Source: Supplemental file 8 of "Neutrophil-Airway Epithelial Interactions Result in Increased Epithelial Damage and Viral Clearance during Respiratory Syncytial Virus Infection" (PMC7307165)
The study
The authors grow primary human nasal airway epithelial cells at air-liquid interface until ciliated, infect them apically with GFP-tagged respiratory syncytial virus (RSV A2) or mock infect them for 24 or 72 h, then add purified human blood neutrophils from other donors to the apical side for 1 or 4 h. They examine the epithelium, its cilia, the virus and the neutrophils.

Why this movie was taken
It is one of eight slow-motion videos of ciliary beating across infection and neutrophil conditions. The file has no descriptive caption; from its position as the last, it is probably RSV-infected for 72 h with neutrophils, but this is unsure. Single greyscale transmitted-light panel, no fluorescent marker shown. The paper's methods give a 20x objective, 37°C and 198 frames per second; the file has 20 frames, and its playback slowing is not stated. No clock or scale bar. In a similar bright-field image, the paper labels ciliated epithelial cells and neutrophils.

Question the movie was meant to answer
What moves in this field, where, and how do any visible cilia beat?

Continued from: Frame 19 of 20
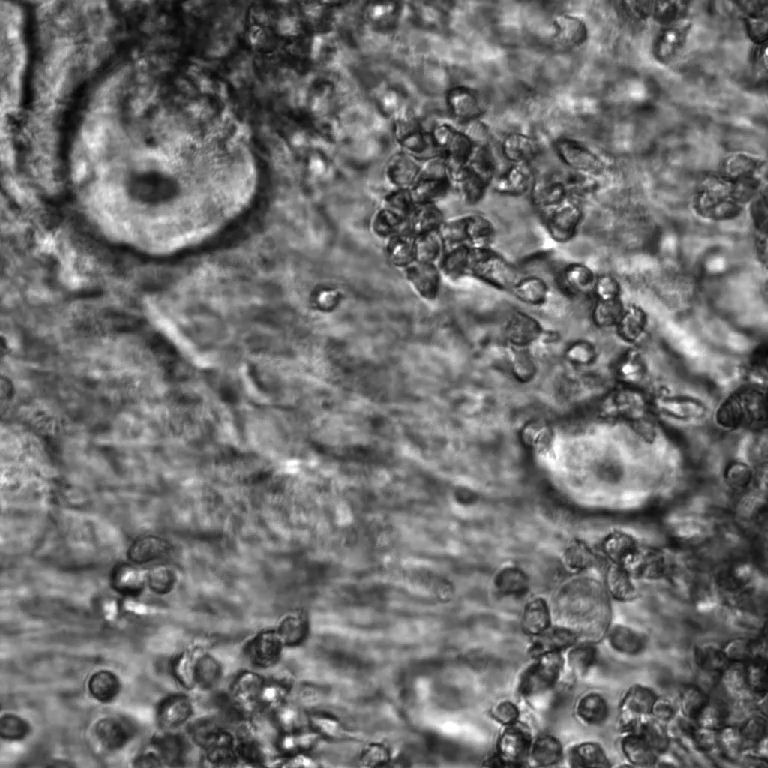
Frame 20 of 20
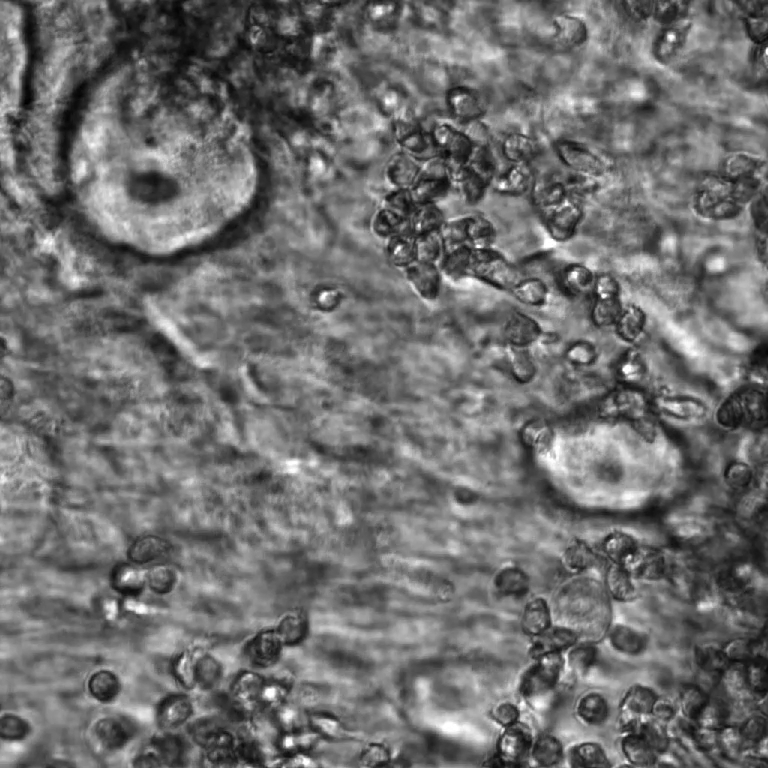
The rocking continues to the last frame, now mainly below and along the lower edge of the cluster. The elongated cell moves toward the end of its arm by about 0.06 of a diameter, while the upper cell of the pair and the nearest chain cells swing back toward the lone cell. The tapered cell also reverses; the topmost cell is near a turning point and barely moves. Hair-like texture at the rounded body on the epithelial edge beside the trio changes strongly again.

Over the whole movie, loosely held neutrophils oscillate about nearly fixed places while the large rounded bodies stay still. The cells below the cluster repeat about every three frames, those at the upper edge and the distant isolated cell about every four, and the elongated cell in between. About two fifths of the field repeats in a similar way, so cilia probably still beat over much of this surface, in patches that do not share one rate. The trio and the lone cell creep slowly instead, by less than a tenth of a diameter. Adhesion or mucus probably holds the cells in place.

Stroke shape and direction stay unresolved. No control is shown here, so no effect of infection or neutrophils can be judged.

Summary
In airway epithelium, dynein-driven cilia beat to move the overlying fluid and mucus. Here rounded cells, probably neutrophils, lie on that surface, and many are rocked rhythmically without being carried away. The main cluster's topmost cell swings away from the tapered cell by frames 3, 7, 11 and 15, returning between, a cycle of about four frames. The tapered cell and a distant isolated cell below the trio keep nearly the same rhythm. The pair and chain below the cluster repeat about every three frames, and the elongated cell at the cluster's lower edge about every three and a half. The fine epithelial texture repeats too, so cilia or the fluid they drive probably supply the push. The large rounded bodies stay still, so the stage did not drift. The lone cell and the trio barely oscillate and creep by less than a tenth of a diameter. Adhesion or mucus probably tethers the cells. No neutrophil visibly crawls or changes neighbours.

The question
The movie answers this in part. Loosely held neutrophils move back and forth by up to about a tenth of their diameter throughout, at the main cluster's upper and lower edges, below it and in the distant group. About two fifths of the field, including neutrophil-free epithelium, brightens and darkens periodically, mostly every three to five frames, so cilia probably still beat over much of the surface. The rhythm differs between neighbouring patches, so they do not share one fixed phase. Vibration would not give several local rhythms around motionless bodies.

The true frequency is uncertain. At 198 frames per second these cycles would mean 40 to 66 Hz. A related nasal model infected with RSV for 72 h beats at about 13 to 15 Hz (PMC7406857), and five other movies from this paper also show cycles of about three to five frames. The files therefore probably skip frames. At those published rates a four-frame cycle implies about 17 to 19 ms per frame and about a third of a second in all. That is too brief to judge crawling or infection. Stroke shape, direction and metachronal waves are not resolved. The condition is uncertain, so no effect of infection or neutrophils can be judged.

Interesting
Cells at the cluster's upper edge cycle every four frames, but the pair and chain just below cycle every three, and the elongated cell between them is intermediate. This probably reflects ciliated patches beating at different rates, with the cluster bridging them. I am fairly sure of the difference, less of its cause, since aliasing could distort it. Full-rate recordings with cilia labelled would test it.

The lone cell barely oscillates, and the epithelium around it shows little periodic texture. It may sit over few or inactive cilia, with no need for firmer adhesion. I am moderately sure of the association, which is one cell. Mapping many neutrophils against labelled cilia, with integrin-blocking, DNase or mucolytic treatment, would separate tethering from weak drive.

Several neutrophils border a pale, finely textured round body, larger than they are, near the smaller large body. It could be a swollen or shed epithelial cell, perhaps infected, that they have bound, or a cyst they lie beside by chance. The arrangement is clear, its identity is not. Viral GFP, EpCAM and viability staining with z-stacks would test this.

